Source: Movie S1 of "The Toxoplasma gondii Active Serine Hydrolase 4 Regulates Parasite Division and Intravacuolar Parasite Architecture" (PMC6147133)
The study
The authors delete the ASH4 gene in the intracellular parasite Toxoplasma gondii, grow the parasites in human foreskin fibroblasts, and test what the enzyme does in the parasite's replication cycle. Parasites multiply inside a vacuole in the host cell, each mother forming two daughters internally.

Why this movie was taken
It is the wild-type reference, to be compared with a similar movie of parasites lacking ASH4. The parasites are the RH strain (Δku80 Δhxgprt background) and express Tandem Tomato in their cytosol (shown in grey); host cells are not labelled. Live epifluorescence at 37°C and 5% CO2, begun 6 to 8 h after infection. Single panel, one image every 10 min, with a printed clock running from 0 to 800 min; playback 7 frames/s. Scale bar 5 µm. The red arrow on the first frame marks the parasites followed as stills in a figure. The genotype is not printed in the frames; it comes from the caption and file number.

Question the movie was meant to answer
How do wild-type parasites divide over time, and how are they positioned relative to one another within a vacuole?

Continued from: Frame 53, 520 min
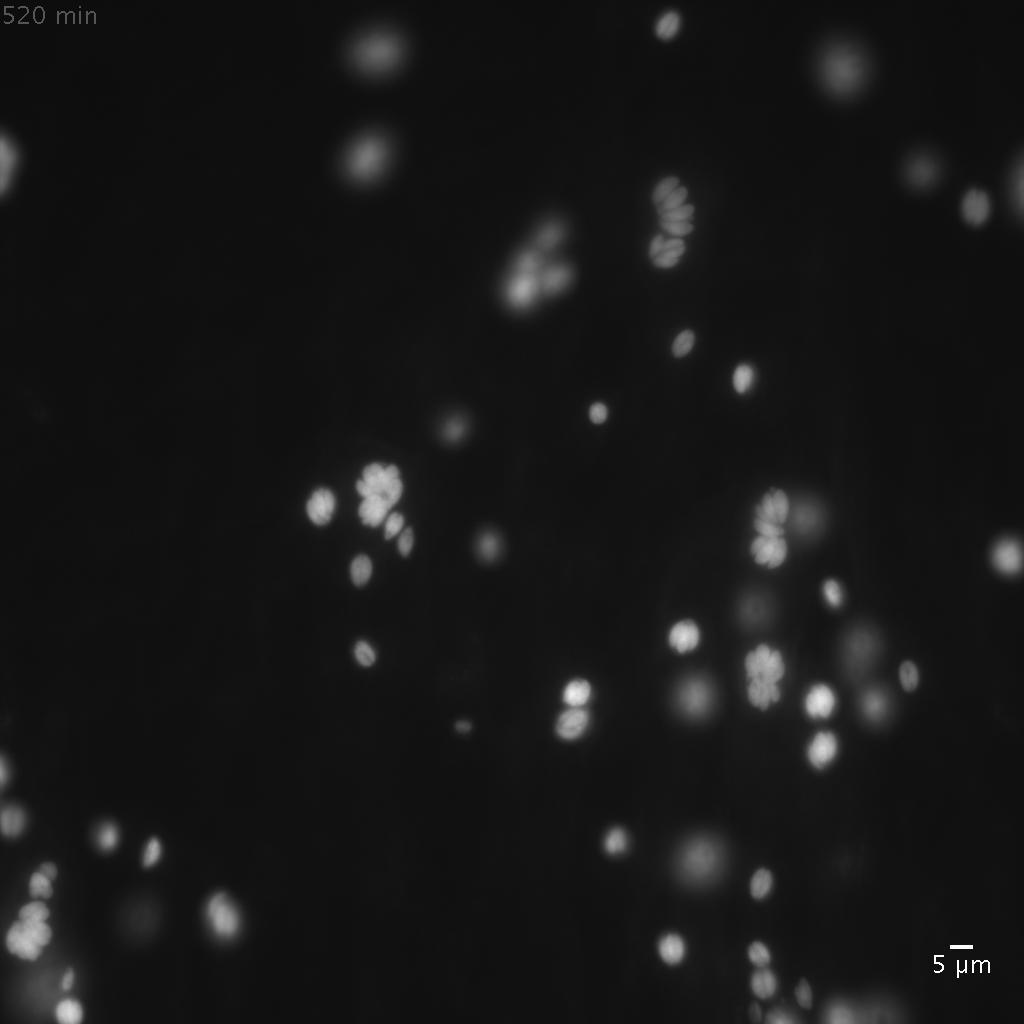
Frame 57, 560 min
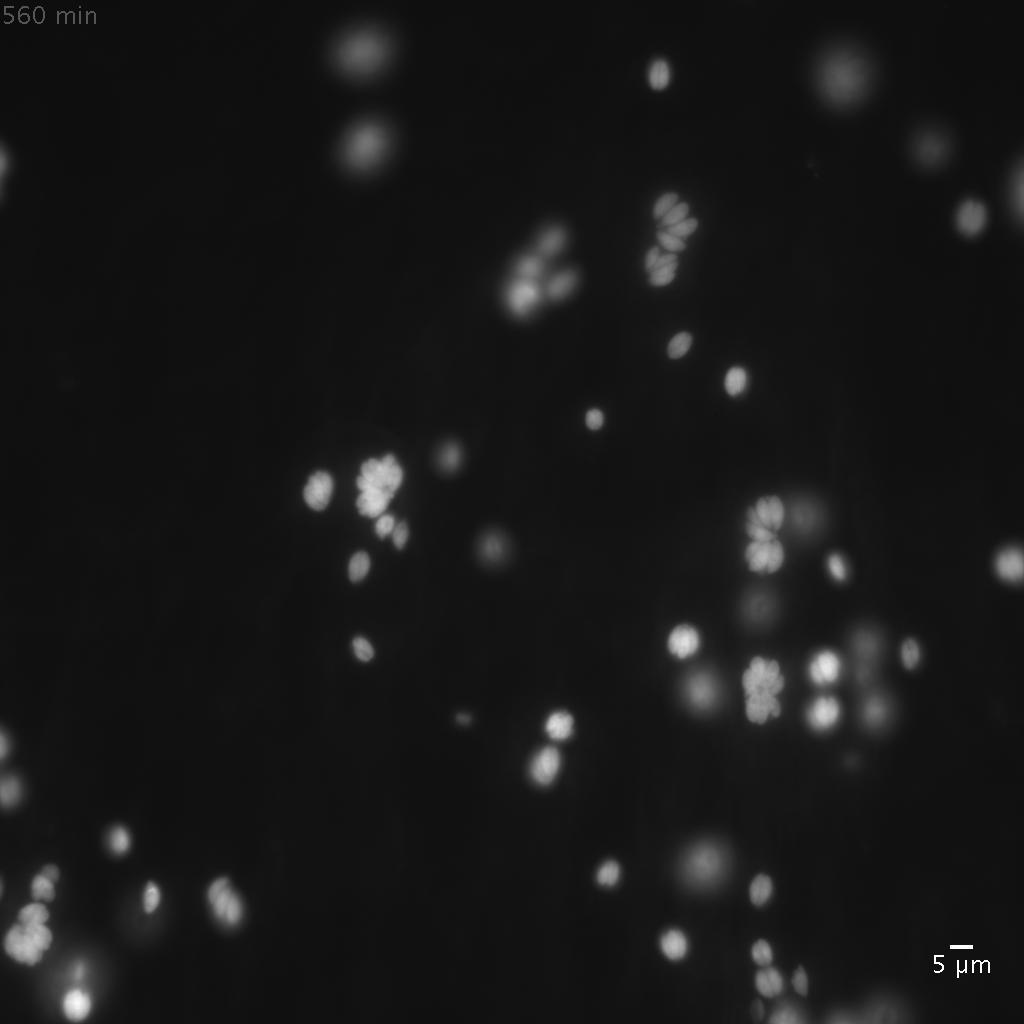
The parasites in the two neighbouring groups spread apart while staying together. The upper group's four plump parasites fan out, the lowest tilting against the others, and the lower group opens into a V of at least three. Both keep their counts, so these are sisters from earlier rounds, pivoting perhaps about basal attachments that the images do not resolve.

The flanking crescent nearer the large cluster has probably divided: by 530 to 540 min its tapered end is blunt and a dark gap lies inside it, and by 560 min it is a short oval, as a pair seen partly end-on would be. The other flanking crescent still has a single, tapered outline. As the two swing from end to end to side by side, the difference shows that neighbouring vacuoles keep their own timing.

A vacuole at the lower left sharpens from a blurred oval into at least three parasites, mainly by coming into focus, so this does not show a division.

The heart-shaped vacuole and its companion move 8 to 11 µm and draw slightly apart. Two compact vacuoles farther right move about 8 µm the opposite way, again pointing to host-driven transport.

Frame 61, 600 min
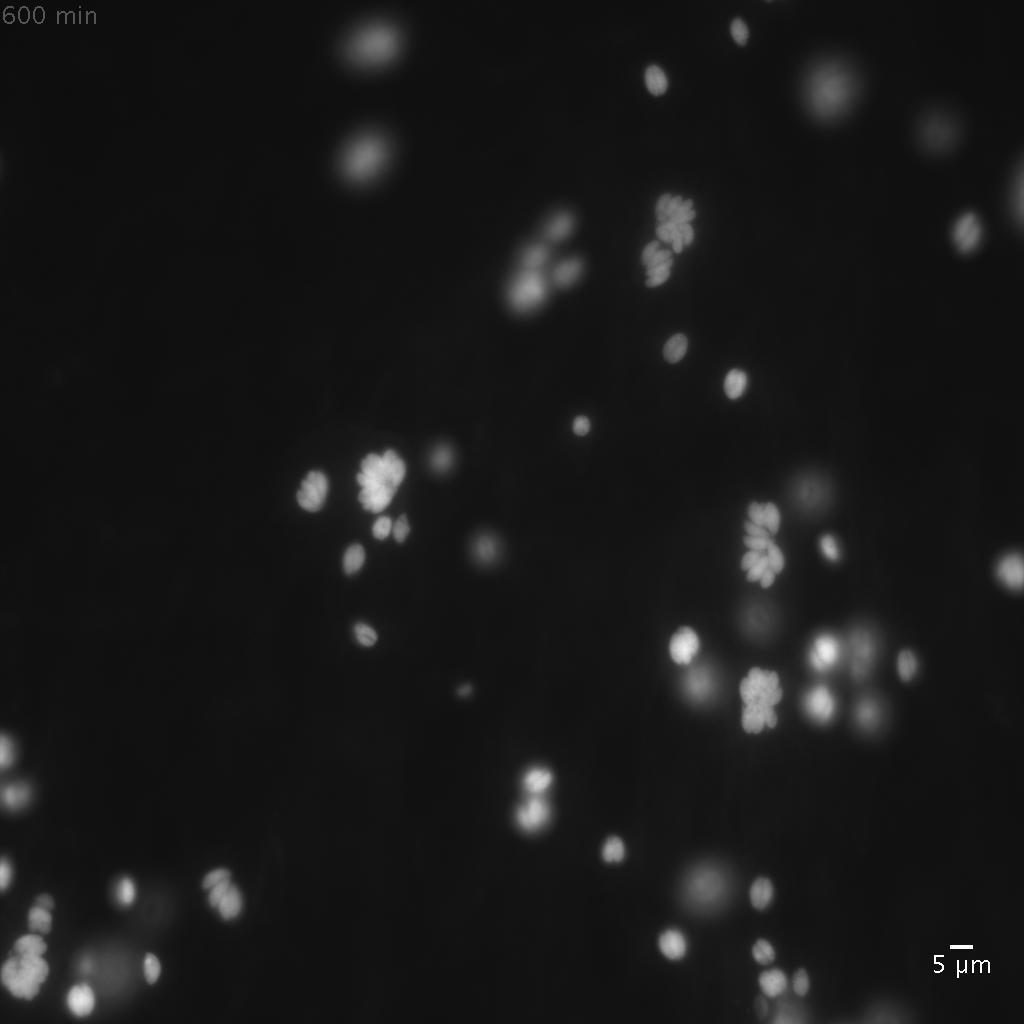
The upper of the two neighbouring groups gives the clearest division so far. Its four broad parasites, fully separate at 560 and 570 min, begin to split at 580 min, the lowest one last, and by 590 to 600 min form a packed set of about eight narrower ones. A doubling in number with slimmer bodies in nearly the same space is hard to get from rotation. All four mothers divide within about 20 min, as cytoplasmic continuity through a residual body would allow. The previous emergence was near 230 min, so the cycle here is about 350 min, close to 6 h. The lower group resolves as about four narrow parasites, with no new division.

The fanned two-part cluster spreads about eight plump petals, one projecting below, which looks like opening rather than a new round.

Of the flanking crescents, the nearer is now a short oval with a dark centre, probably a pair; the other bulges on one side from 580 min, perhaps an early sign of emergence. The heart-shaped vacuole and its companion travel 11 to 13 µm, then slow after 590 min and close up again.

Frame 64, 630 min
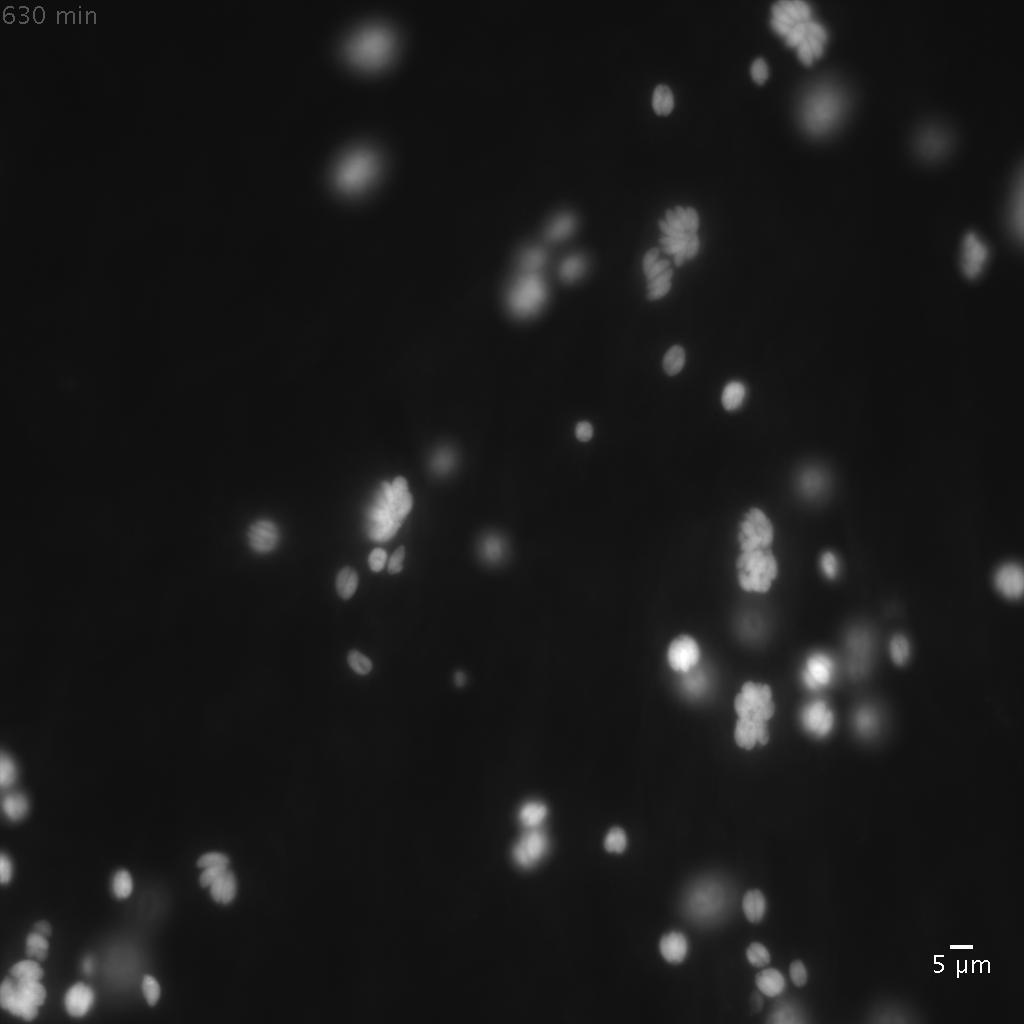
The two-part cluster divides. Its roughly eight plump petals are still distinct at 600 min, become jagged at 610 min, and by 620 to 630 min are replaced by many narrower lobes with small dark gaps between them in both halves. Eight mothers releasing about sixteen daughters within some 20 min fits; a turn would not thin the bodies throughout. Its last probable emergence was near 240 min, so this cycle is also about 6 h.

The upper of the two neighbouring groups keeps about eight slim parasites, now radiating from one side like a rosette. The farther flanking crescent, which bulged on one side, ends in two lobes from 610 min, so it too has probably become a pair.

The vacuole at the far right changes from a simple pair into a jagged, several-lobed body after 610 min, a possible emergence.

The large cluster turns narrower, moving about 7 µm with its crescents. The vacuole beside it, which holds several parasites, separates by travelling about 15 µm, mostly from 610 to 620 min, probably carried by host movement.

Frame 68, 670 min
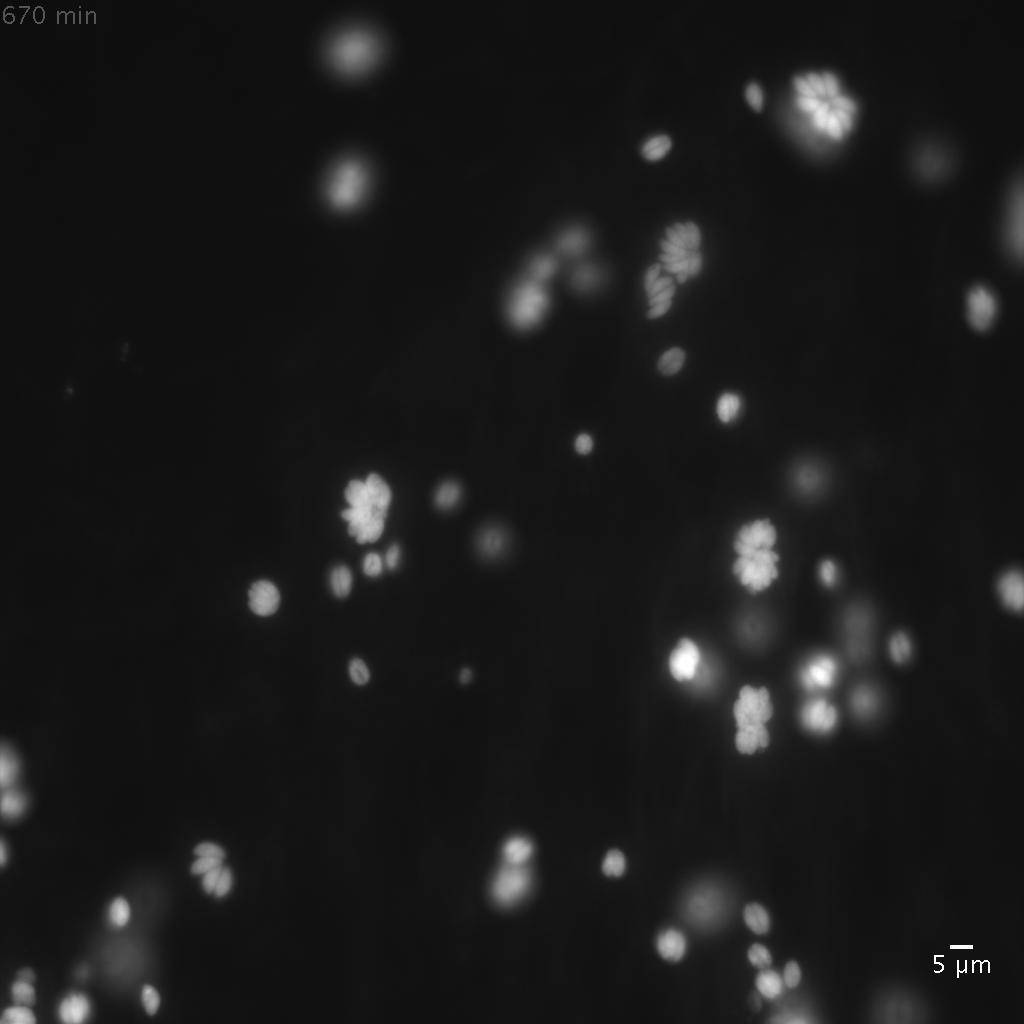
The parasites are mostly holding their recent divisions and turning within their vacuoles, with no new doubling I can count. The large cluster beside the crescents swings from a slanted sheaf of slim fingers into a rosette, mostly between 640 and 660 min. Its lobes look broader because the parasites are coming end-on, which fits sisters pivoting together, perhaps about shared basal ends. The cluster near the upper edge, which has moved fully into the field, opens into about eight plump parasites radiating from a common centre.

The upper of the two neighbouring groups keeps about eight parasites, and the lower resolves as four slim ones. The lower-left vacuole shows four plump parasites in two pairs. The two-part cluster, compact again, shows many narrow petals round its edge, which supports its doubling.

The third crescent shows clear lengthwise clefts, so it is at least a pair. The far-right vacuole is smooth again after moving about 11 µm, leaving its suggested emergence unproven.

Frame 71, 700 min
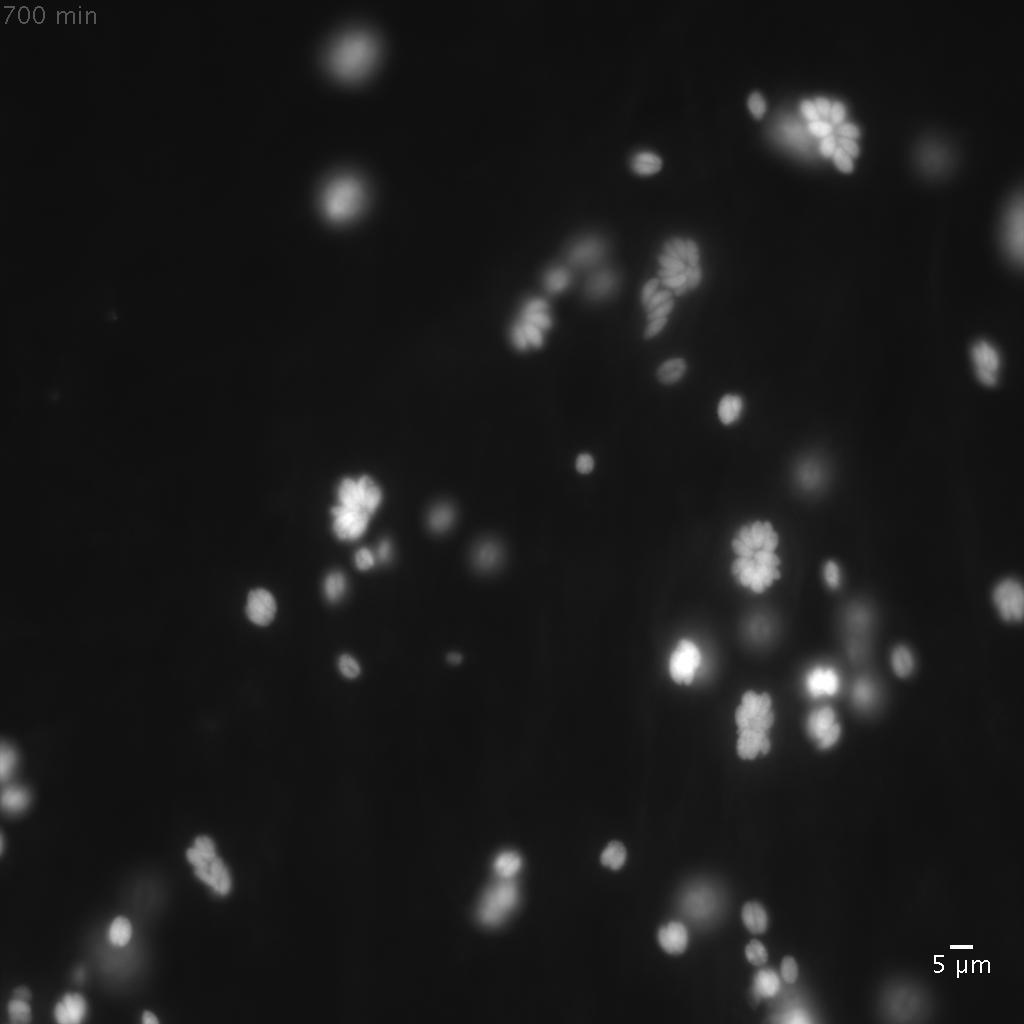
The lower-left vacuole divides. Its four plump parasites, two pairs splayed apart, are distinct at 680 min. At 690 min the upper two break up, and by 700 min the lower two have followed, leaving a longer group of more numerous, slimmer bodies around a dark gap. Four mothers releasing about eight daughters within some 10 to 20 min fits, with the two pairs slightly out of step; rotation would not thin all four.

The cluster near the upper edge gradually unfolds into a curved fan of about eight plump parasites that stay in contact, as sisters hinging about shared basal ends might. The blurred vacuole beneath it slides out to one side, so it is probably a separate vacuole at another depth. The upper of the two neighbouring groups keeps about eight parasites and the lower four.

The far-right vacuole travels about 12 µm, probably with host movement, and looks lobed again; rotation could have hidden its extra parasites at 670 min. A formerly blurred cluster left of the neighbouring groups shows several parasites as it comes into focus, so this is not evidence of division.

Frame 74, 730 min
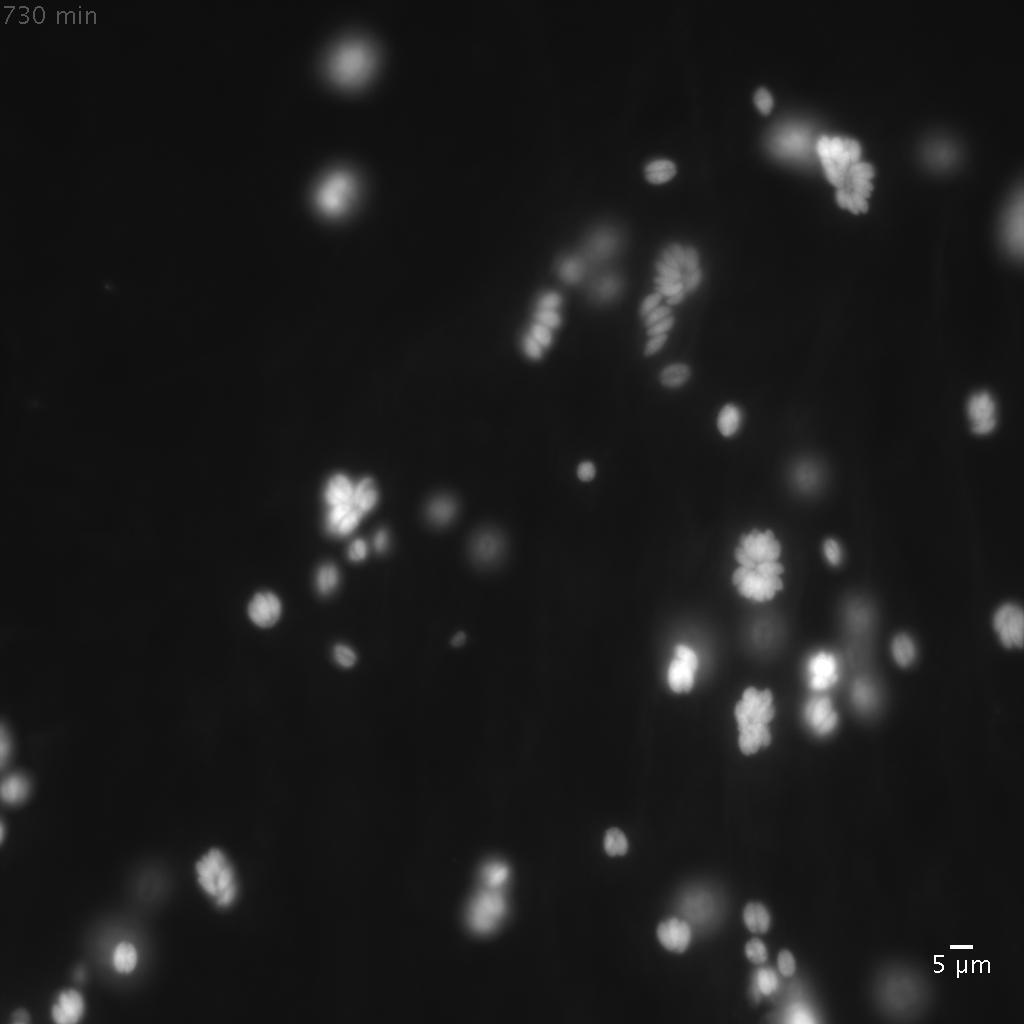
The parasites near the upper edge divide. About eight plump ones radiate separately at 700 min; by 710 min none is left, and slimmer, closely packed bodies fill the same cluster. By 720 to 730 min these form a bright, overlapping wedge joined to a fan of narrow petals. The cluster also folds and moves about 9 µm, but turning alone would not thin every parasite within 10 min. Eight mothers releasing about sixteen daughters nearly together fits best, although overlap prevents a count.

At the lower left, the newly divided parasites stay slim and numerous, lying along the sides of an elongated group with a dark gap between them, so the change near 690 to 700 min was a lasting doubling.

The upper of the two neighbouring groups keeps about eight parasites, and the lower's four slim sisters slide into a clearer oblique stack, still touching. The cluster to their left straightens into a row of about four lobes. The far-right vacuole travels another 11 µm and stays lobed, which favours several parasites inside.

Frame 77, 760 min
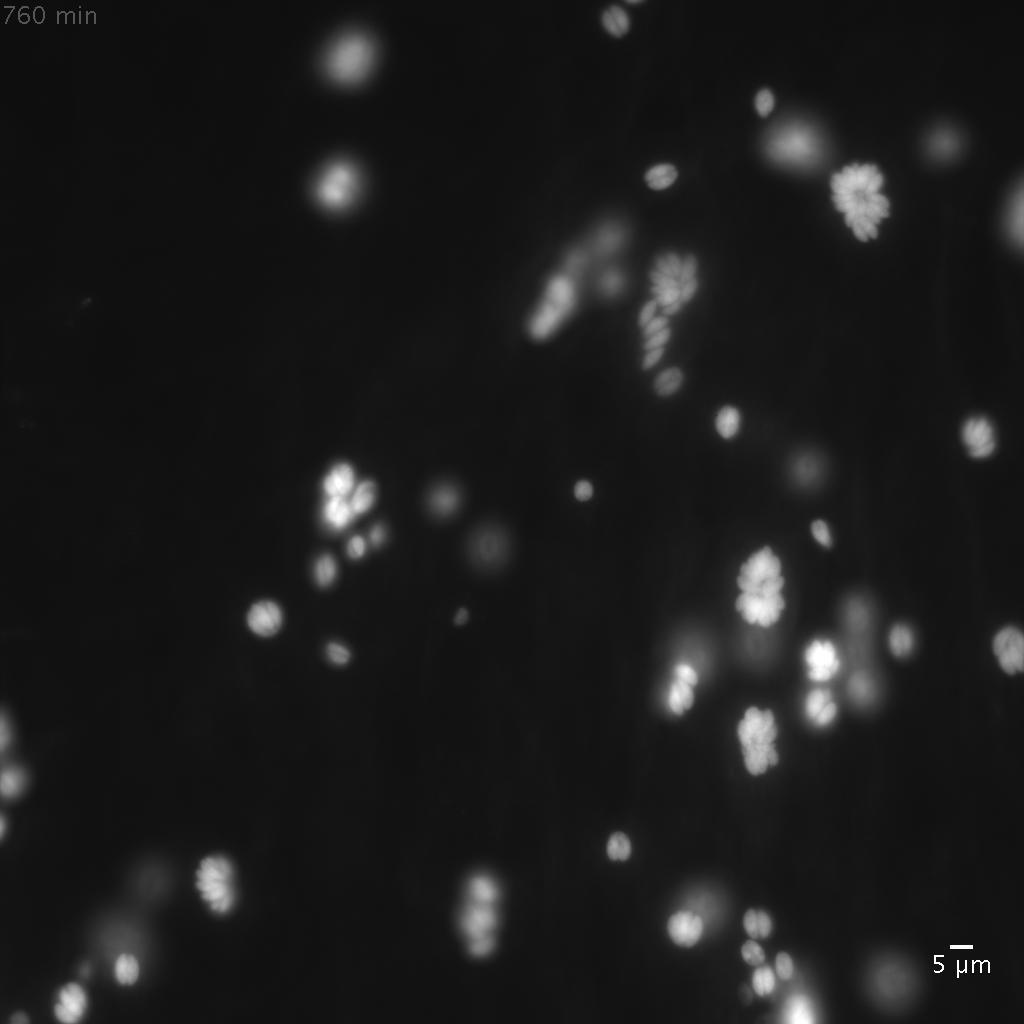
The parasites near the upper edge open into a rosette, strengthening the case that they divided around 710 min. The bright wedge and its attached fan stay folded through 740 min, then spread by 760 min into at least a dozen slim parasites radiating from one centre. That is more, and slimmer, bodies than the plump fan at 700 min. The radial order fits sisters tethered at their basal ends, but no residual body can be resolved.

The large cluster beside the crescents, a single mass with clefts at 730 min, opens into three bundles, with a dark gap isolating one by 750 min. Each bundle moves as a unit, so the parasites are probably more firmly held within bundles than between them, though this may also be a vacuole unfolding in depth.

At the lower left, the divided group lines up as a sheaf of slim lobes, about eight, which fits its doubling near 700 min. The upper neighbouring group keeps about eight parasites and the lower four. The far-right vacuole moves only about 5 µm and turns to show oblique clefts, further supporting several parasites inside.

